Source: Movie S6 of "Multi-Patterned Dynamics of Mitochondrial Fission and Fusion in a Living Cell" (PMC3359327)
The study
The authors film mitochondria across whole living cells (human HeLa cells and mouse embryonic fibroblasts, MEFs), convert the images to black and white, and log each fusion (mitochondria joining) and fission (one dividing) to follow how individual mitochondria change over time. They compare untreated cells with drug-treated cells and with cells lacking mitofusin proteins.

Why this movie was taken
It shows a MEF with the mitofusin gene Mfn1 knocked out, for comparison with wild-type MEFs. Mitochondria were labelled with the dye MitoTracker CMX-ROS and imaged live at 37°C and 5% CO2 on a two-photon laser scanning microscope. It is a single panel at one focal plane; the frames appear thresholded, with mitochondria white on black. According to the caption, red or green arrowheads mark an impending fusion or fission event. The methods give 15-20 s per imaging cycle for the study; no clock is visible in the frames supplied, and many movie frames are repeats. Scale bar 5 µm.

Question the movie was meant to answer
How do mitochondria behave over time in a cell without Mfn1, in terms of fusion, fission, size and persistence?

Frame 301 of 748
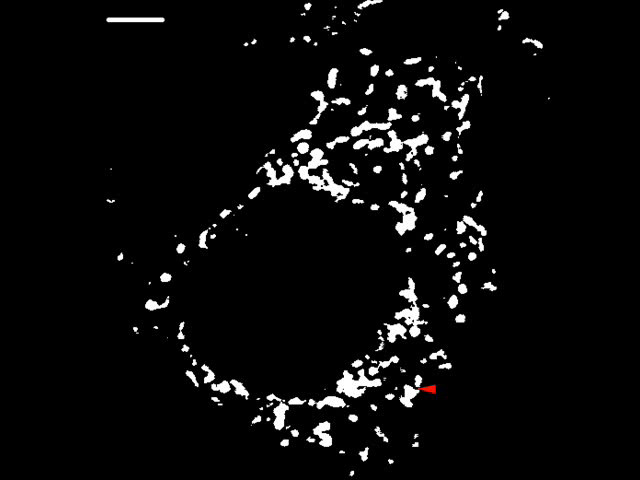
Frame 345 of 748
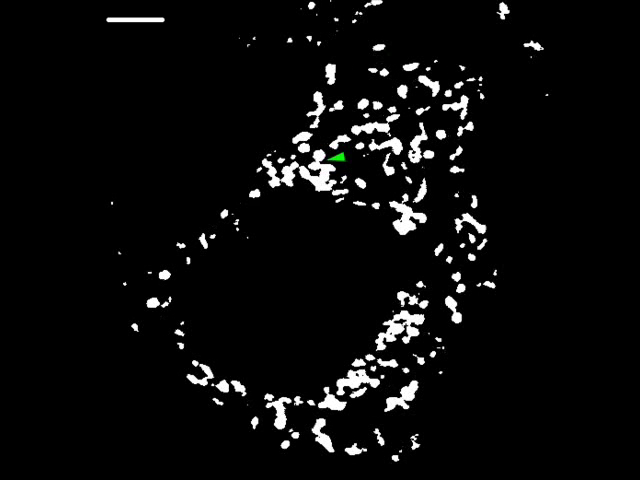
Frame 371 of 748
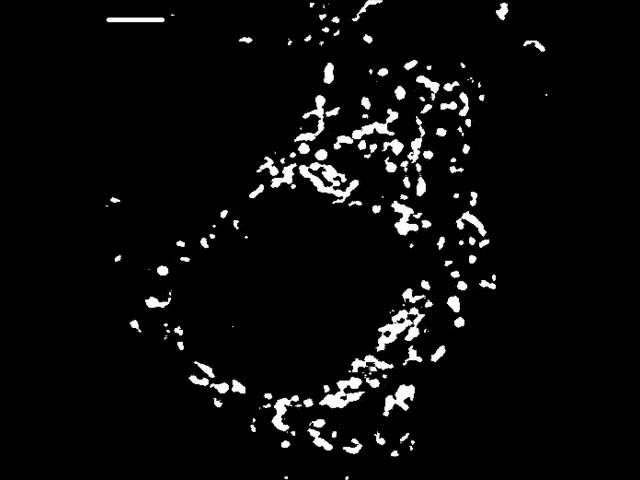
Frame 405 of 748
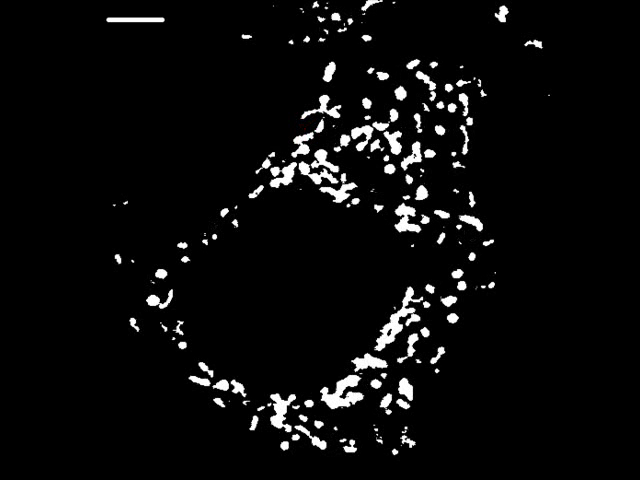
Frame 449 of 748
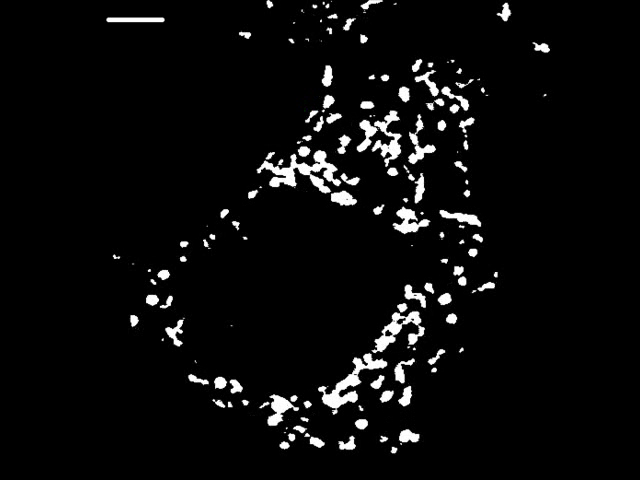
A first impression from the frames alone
The same two mitochondria dock, part and re-dock in three bouts of increasing length. The frames and notes show one sphere meeting the same thin partner for about 2, then 6, then 12 distinct images (301-315, 359-435, 509-675) and parting each time. The partners are isolated, so crowding explains this less well than elsewhere. The sphere keeps its outline instead of blending into its partner, as expected if outer membranes are tethered but fusion often stalls. With Mfn1 absent, Mfn2 is the only mitofusin that could hold them. Inference: Mfn2-only contacts may be good at docking and poor at completing fusion. A shared ER or cytoskeletal anchor, or a thin bridge crossing the focal plane, could look the same. Three bouts are too few to show a real lengthening trend.

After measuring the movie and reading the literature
Two mitochondria touch and part repeatedly
A round mitochondrion and its thin neighbour join and separate three times in these black-and-white images (1 pair, 1 cell), but repeated contacts are common in the same cell and also occur where Mfn1 is present, and nothing here tests whether Mfn2 held them or whether they fused.

What cannot be tested comes first. Whether the pair fused, or was tethered by Mfn2, needs a matrix-mixing marker, an outer-membrane marker and z-stacks. The movie is binary, with one dye and one plane, and no Mfn2-null movie exists.

Mitochondria constantly meet, merge and divide. The first reader picked out one round mitochondrion in an Mfn1-null fibroblast that met a thin neighbour three times, for longer each time, and proposed that Mfn2 alone docks well but completes fusion poorly.

The contacts are real in the images, for 1 pair in 1 cell. The file has 50 distinct pictures. From frame 211 the pair is apart for 6, joined 2, apart 2, joined 6, apart 4, joined 12, apart 4, and a whole-cell tracker found the same bouts. The final joined image depends on the cut-off, and one-pixel erosion breaks the later bouts. Some gaps reach 4-5 pixels, about 0.4 µm; others are 1-2 pixels, near or below resolution. A speck-sized contact at frame 225 was overlooked.

The behaviour is not special to this pair. In the same cell 36 of 85 round tracks have at least three contact bouts, 9 of 85 in one direction. With Mfn1 present, one-direction repeats appear in wild type (2 of 25; 0 of 38 after rescaling) and CCCP-treated HeLa (4 of 33), including one lengthening triplet of 1, 6 and 9 images. The double-null cell had 0 of 28, as the Mfn2 idea would predict, but has only 19 images, and 12 of 28 tracks there still touch and part at least twice.

Of the 36 tracks, two lengthen strictly and four shorten; a memoryless switch gives a lengthening triplet in about 5% of tracks. Picking one from 85 explains the trend.

The flank gains signal more than threefold while the cell total is flat, and greyscale shows dim mitochondria there that thresholding drops. Against a focus explanation, total area is the same in joined and apart images. Against a crowding explanation, this is the most isolated pair of its class.

The source paper already describes adjacent mitochondria that join, split and reunite, and counts binarised contact as fusion; it does not mark this pair. Strong MFN2 tethering is known from biochemistry.

My judgement, inferred, is that two confined neighbours jostle in and out of apparent contact, perhaps with some true transient fusion. It is a clear example of a known kind of event, and not evidence for an Mfn2 docking defect or a lengthening rule.

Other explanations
1. Real repeated kiss-and-run fusion and fission (~19%). For: broad necks at f509 and f569-629; the paper counts such joins as fusion. Against or missing: no matrix-mixing marker; the sphere keeps its outline. Untested.

2. Mfn2-only tethering that docks but stalls (~6%). For: MFN2 is reported to form sustained dimers with high tethering efficiency; 0 of 28 double-null tracks have three one-direction bouts. Against: such bouts occur with Mfn1 present (WT 2 of 25, CCCP HeLa 4 of 33); 12 of 28 double-null tracks still have >=2 contact bouts with no mitofusin. Untested mechanism.

3. Permanent bridge leaving focus or falling below threshold (~9%). For: rising flank signal, dim mitochondria lost by thresholding, necks of 1.5-2.5 px. Against: 4-5 px gaps with blunt ends at f449-465 and the end. Needs z-stacks.

4. Drift, splice or compression artefact (~1%). Against: drift <=0.4 px per step and repeated copies differ only slightly.

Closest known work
Nearest opened: PMC3359327 (source) - the same class of event, adjacent mitochondria that join, part and rejoin, pooled by pattern. What is left as new is only a longer series (three bouts) for one pair. PMC6820788 (opened at passages): MFN2 forms sustained dimers with high tethering efficiency, which its authors say may not favour fusion; same idea as the reader's mechanism, but from structures and biochemistry, not repeated docking in a cell. Abstracts only, not opened: PMC9568670 (Mfn2 disease variant tethers stably and blocks fusion), PMC4929004 (yeast mitochondria dock in a ring before fusing), PMC5056443 (actin cycles fragment mitochondria that then re-fuse). Two leads recalled from memory, the original kiss-and-run paper (Liu 2009) and Chen 2003 on mitofusin-null cells, could not be opened under the ids tried.

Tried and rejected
First area-based tracker lost merged spheres and crashed in printing; replaced by distance-map tracking. Negative neck values in a check mean the partner vanished before the neck broke and are not widths. Rejected: one-pixel flicker alone and whole-frame drift. Not supported as the switch: global brightness (13,164 v 13,153 px) and partner area trend within f285-731 (rho 0.19, p 0.31); partner area is larger when joined (mean 76 v 57 px), which could be cause or result.

The genotype comparison is weak: one cell each, Mfn1&2-null has 19 images, scenes differ in density (fraction joined 0.72 Mfn1-null, 0.95 WT), and counts depend on detector size (WT 2 of 25, 5 of 104 or 0 of 38). Partner identity was not verified in most of the 36 tracks. My first report wrongly said that no one-direction lengthening triplet was seen elsewhere; a check lists one in CCCP HeLa (1, 6, 9).

